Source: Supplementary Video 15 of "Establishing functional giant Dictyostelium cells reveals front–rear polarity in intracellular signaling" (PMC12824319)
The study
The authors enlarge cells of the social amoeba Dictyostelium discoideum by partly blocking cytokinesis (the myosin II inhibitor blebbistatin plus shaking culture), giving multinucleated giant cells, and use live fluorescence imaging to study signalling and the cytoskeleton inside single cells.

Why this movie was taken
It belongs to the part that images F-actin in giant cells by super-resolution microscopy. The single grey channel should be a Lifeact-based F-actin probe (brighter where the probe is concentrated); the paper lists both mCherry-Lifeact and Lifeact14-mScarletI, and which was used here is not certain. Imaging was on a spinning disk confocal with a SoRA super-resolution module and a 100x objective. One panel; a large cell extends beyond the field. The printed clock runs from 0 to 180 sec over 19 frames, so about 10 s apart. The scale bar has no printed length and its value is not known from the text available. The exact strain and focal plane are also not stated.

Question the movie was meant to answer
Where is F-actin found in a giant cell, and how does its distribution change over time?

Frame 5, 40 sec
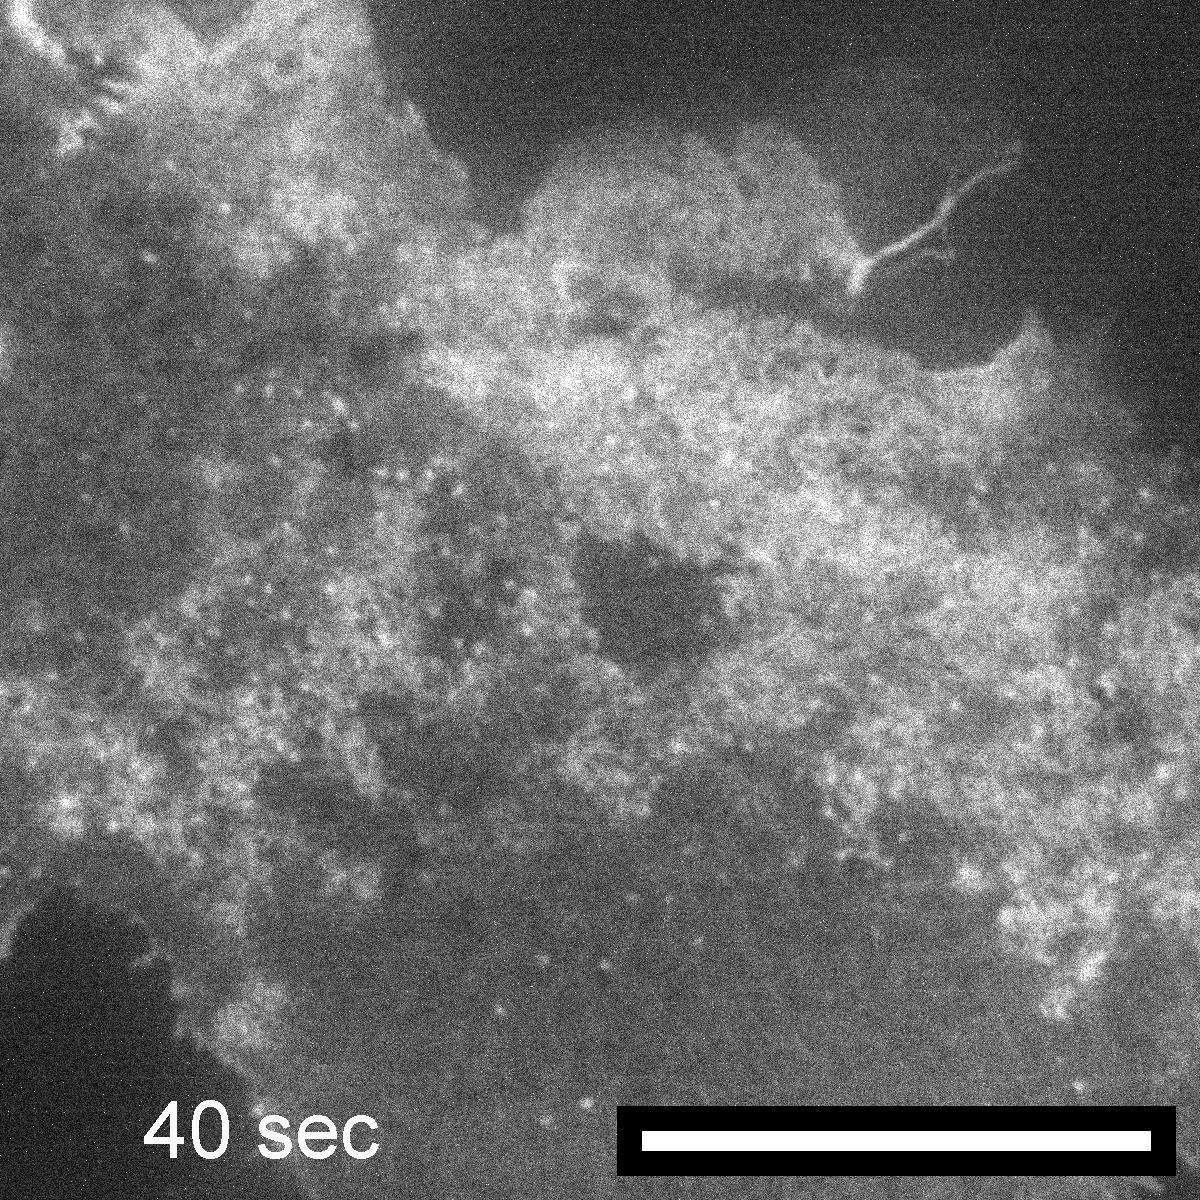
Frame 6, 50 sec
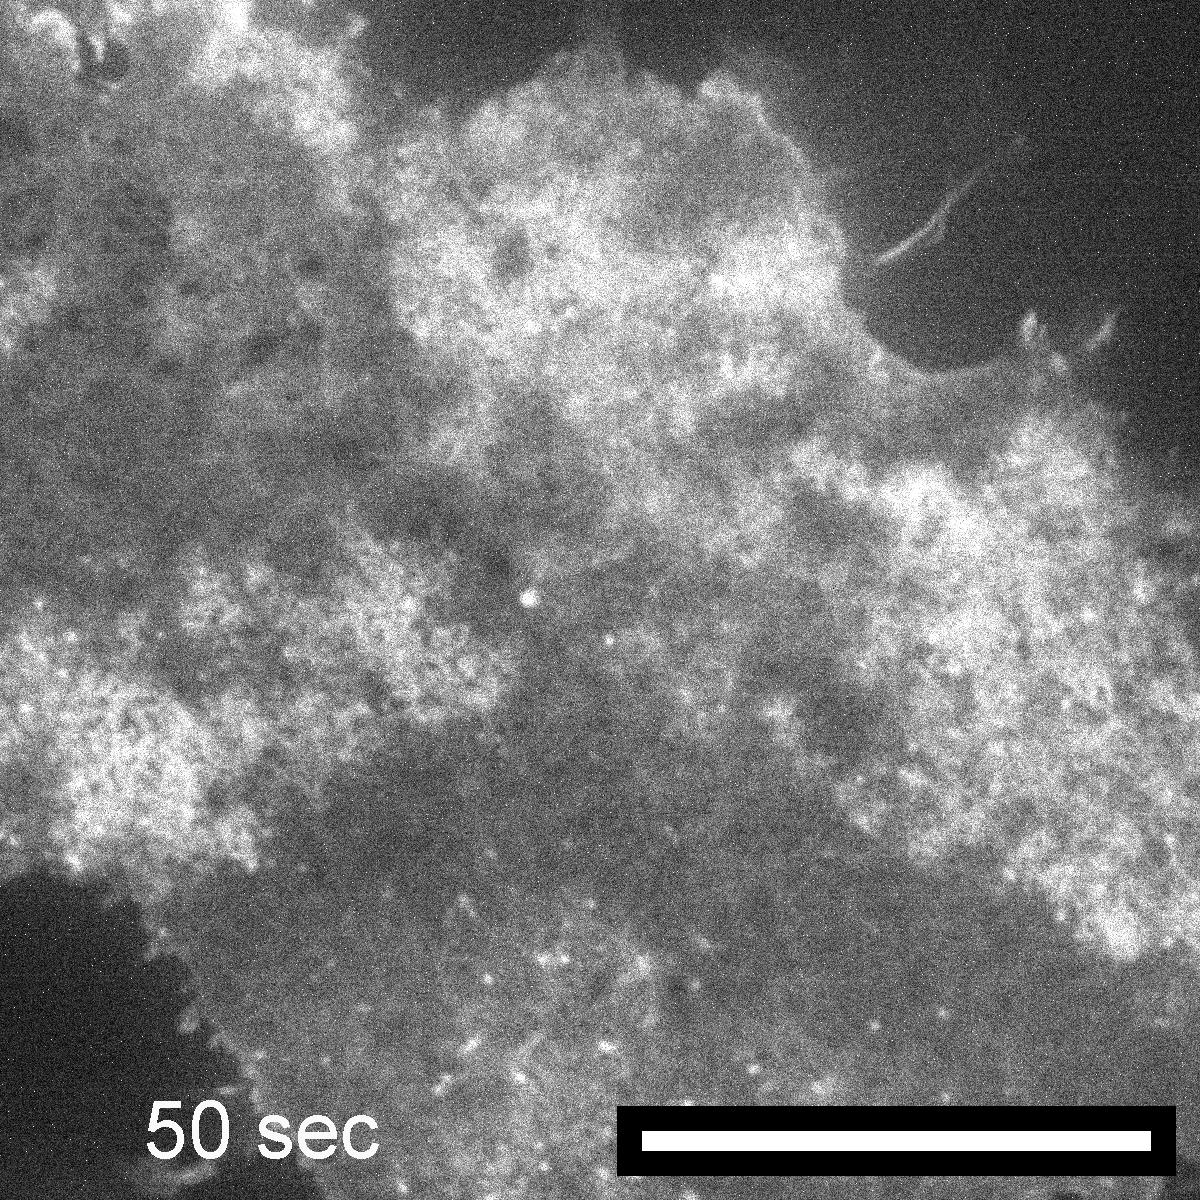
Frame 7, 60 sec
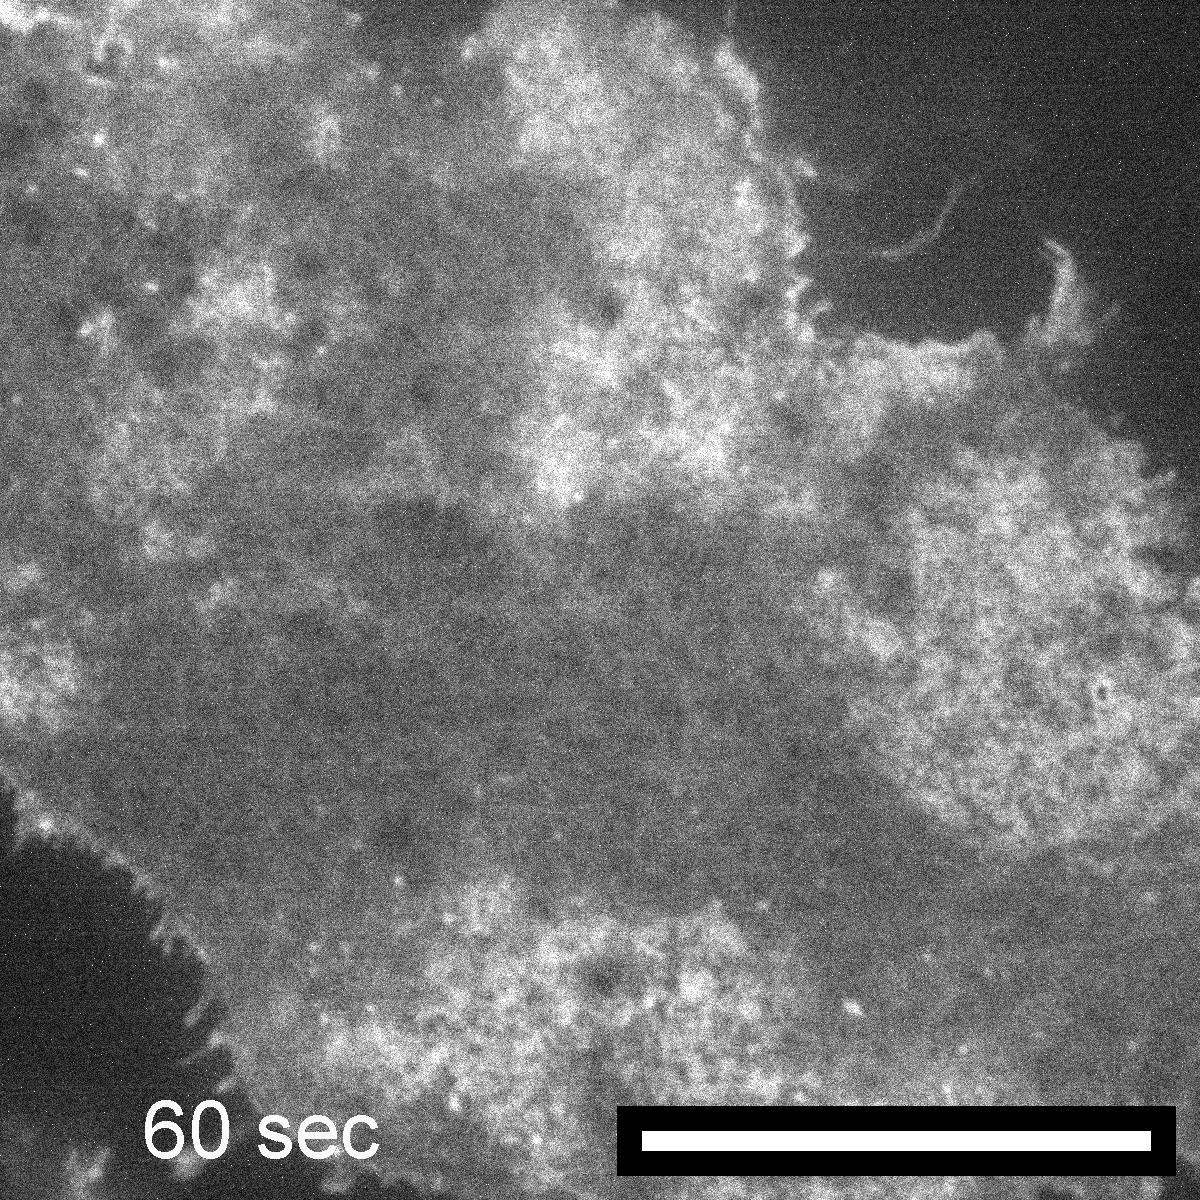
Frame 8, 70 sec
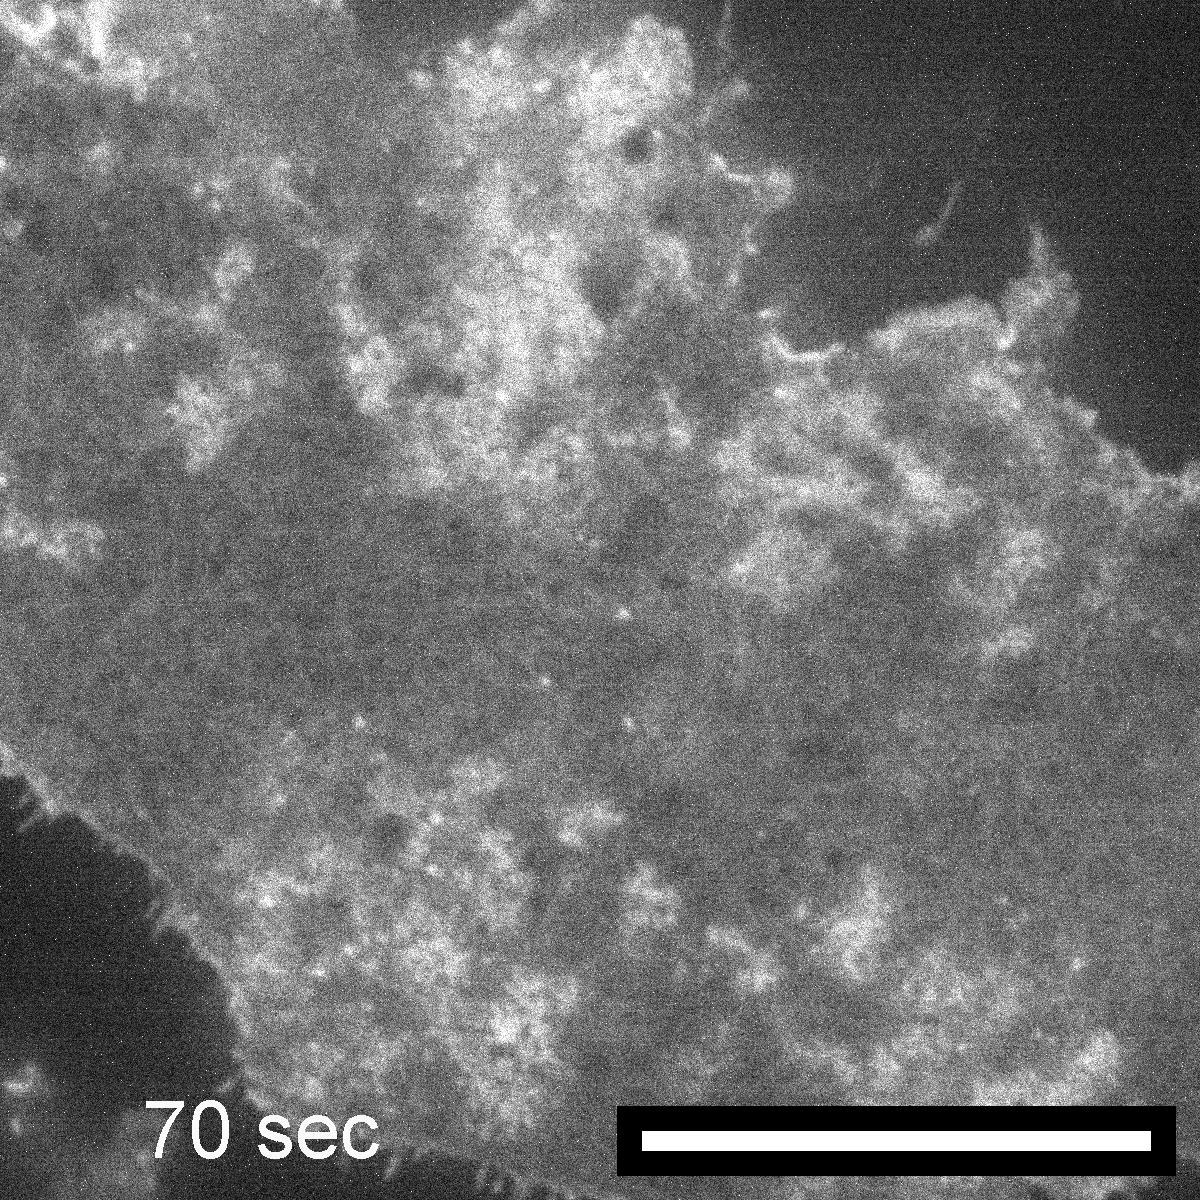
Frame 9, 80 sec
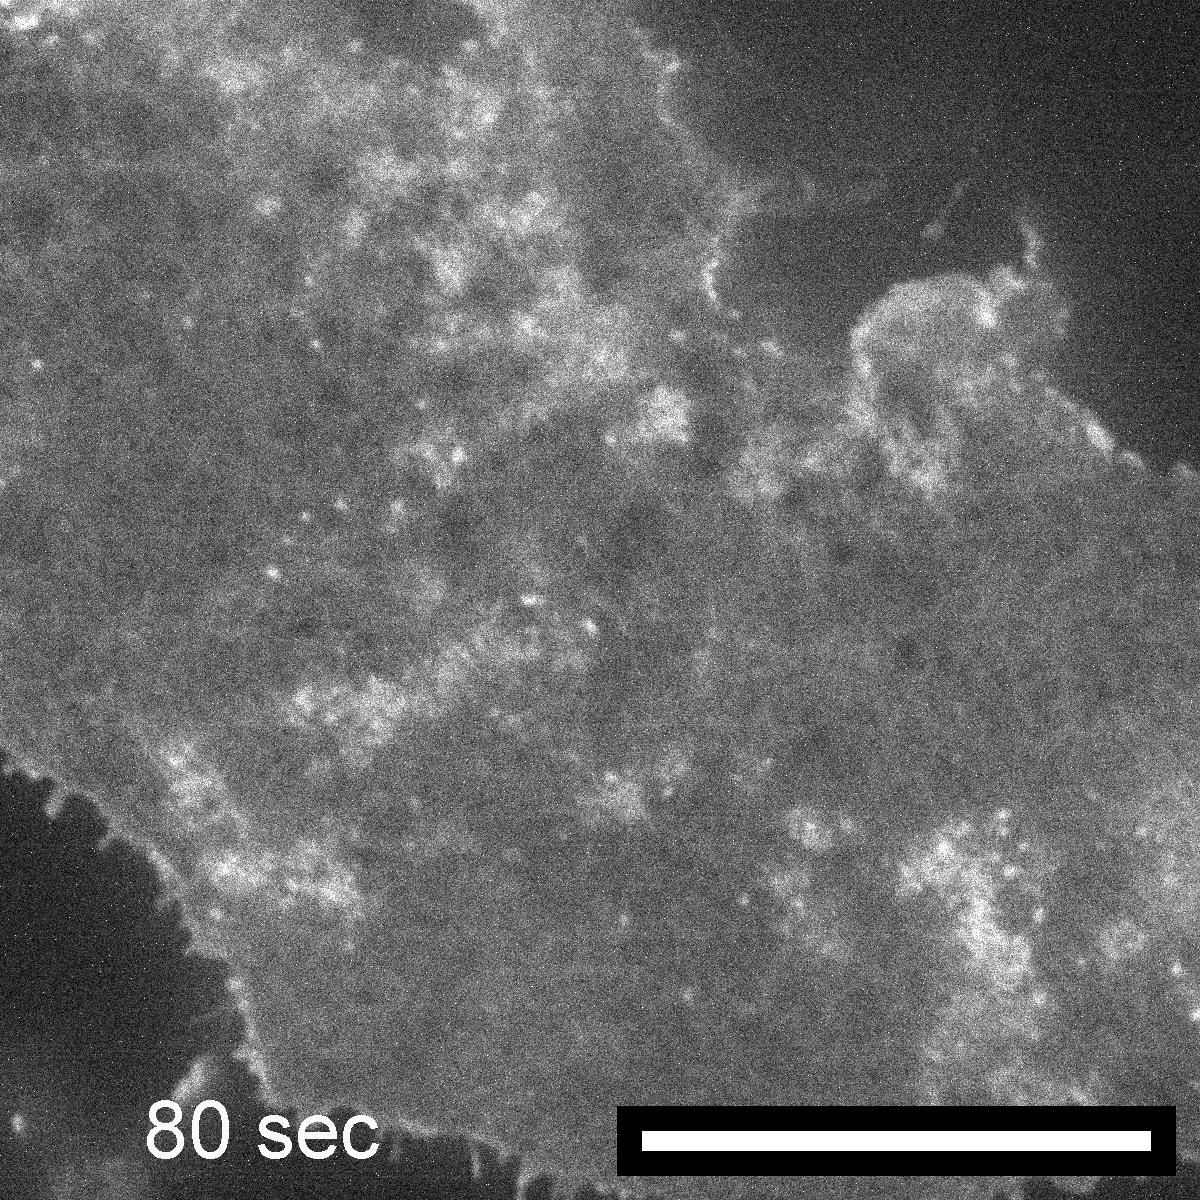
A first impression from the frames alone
One flank fires three times with shrinking extent, like a damped train. Seen: this flank is covered by dense meshwork at 40-60 sec, mostly clear by 80 sec, covered again at 90-110 sec by a smaller domain, clear at 120 sec, and holds a small patch only at 130 sec. Nothing comparable follows. The notes describe the second firing but treat the 130 sec patch as a separate brief event. Inference: successive firings at about one place, each smaller, suggest a system drifting below its firing threshold after one large stimulus, rather than a steady oscillator or one long refractory period. Cropping at the field edge could make the later domains look smaller.

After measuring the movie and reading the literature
One actin flank refires, but damping is unproven
In one giant amoeba, one stretch of the underside is covered by dense actin three times in about 100 seconds, with less area in view each time, but the last patch is cut by the picture edge and all three are about equally bright, so a fading train is not shown.

Three tests that a damped train needs cannot be run here: a wider field, faster frames, and a signalling probe. So cause, threshold and travel are untested. What follows rests on one flank of one cell in one movie.

The flank does fire three times. At 40-60 s it is part of a burst that covers about half of the cell in view. It is active again at 80-110 s, and a patch appears at 130 s. It is then quiet to 180 s. Area in view falls from 212 to 96 to 25 um2 at a moderate cut and from 189 to 78 to 14 um2 at a strict one. The moderate cut also reads 9-25 um2 before the event, so the strict cut is the safer evidence for the third patch. The lower flank is already active at 80 s, when the upper flank is clear.

The shrinkage is partly real. From first to second covering, the median coverage of 104 overlapping flank windows falls from 1.00 to 0.47, inside the view. From second to third it is undecided: the 130 s patch grows denser towards the frame and touches it over 9.4 um. In a small window at that edge coverage is 1.00, 1.00, 0.97 at the moderate cut but 0.98, 0.75, 0.45 at the strict one.

The damped-train reading is not supported. Brightness does not fall: 1.70, 1.65 and 1.67 times cortex. Only 12 of 104 windows show three shrinking peaks, and 16 have a second peak at least as full as the first. The neighbouring bay protrusion brightens to 140 s. But whole-cell coverage does decay to about 0.05, which fits a cell settling down.

The second covering changes place between frames (overlap 0.12-0.29) and its centre shifts about 10 um up the flank box by 100 s, but it turns back at 110 s and moves only about 6 um over a larger region. One moving wave and successive patches both fit.

In the one comparable companion movie, activity collapses and returns (0.345, 0.055, 0.294 of the frame): refiring, with no test of a train.

The best account is smaller transient domains on recovering excitable cortex after a burst, perhaps a response to natural cAMP. The source paper pictures 0-100 s in Supplementary Figure 15b, and the passages read do not discuss refiring. Weaker second cytoskeletal firings in giant cells (PMC6413885) and short-lived basal waves are published. Little beyond this single example is new.

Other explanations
(a) Damped local train drifting below threshold, about 20%. For: area in view falls at both cuts; median window coverage 1.00, 0.47, 0.00; silence at 140-180 s; falling whole-cell coverage. Against: n = 1 flank; brightness flat; third domain cropped; 16 of 104 windows with second peak at least equal to first; neighbouring bay grows. (b) Response to a natural cAMP pulse, a global burst then local secondary patches: about 40% as an upstream cause, compatible with (a) and with the best explanation. For: starved 7.5 h; a secondary actin response is published. Against: no cAMP readout; intervals of about 30-60 s here against 20-25 s published. (c) Aliased fast cytoskeletal oscillator, about 5%: published periods of about 10-13 s cannot be sampled at 10 s. (d) Focus or contact change, about 5%: puncta are sharp when the flank is clear at 120, 140 and 150 s, against it; few puncta are visible there at 80-90 s, so it is less well excluded then. About 10% left to none of these.

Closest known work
Nearest: PMC6413885 (opened), giant Dictyostelium cells with coupled signalling and cytoskeletal excitable networks, where the cytoskeletal network can fire again with a second peak lower than the first, and wave range is set by threshold. Same: basal actin in giant cells, weaker second firing. Differs: electrofused cells, second peak within one wave profile; here separate coverings 30-60 s apart with flat brightness.
PMC8942472 (opened): electrofused giant cells at 10 s intervals, basal actin waves that form, travel briefly and dissipate. Differs: electric field and ridges, no post-burst sequence.
PMC3795335 (opened): primary (about 12 s) and secondary (about 20-25 s) actin response to global cAMP, with a secondary peak in the contact area. Differs: normal-sized cells, known stimulus, shorter times.
PMC4758609 (opened): actin oscillators of about 10-13 s. Differs: faster.
PMC8415421 (opened): secondary Ras-probe accumulation after shear flow; weak match.
Not openable: PMC3838899 and a second id. Title searches did not find the damped-oscillation and giant-cell length-scale papers, so that literature is untested. Left as new: only the description of three coverings of one flank after a burst in one blebbistatin-made giant cell.

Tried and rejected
First segmentation with a global percentile baseline gave false flank signal before the event (20-37% coverage), replaced by per-pixel quiescent normalisation, which still leaves up to 25 um2 residue at cut 1.2. Phase correlation was unreliable in patches touching bright domains. The whole-field window table includes bay-protrusion shape change and its print was truncated, so its counts are not used. No period is claimed from three events at 10 s sampling. Video 14 grid traces include background and a moving cell edge, so they show refiring only.

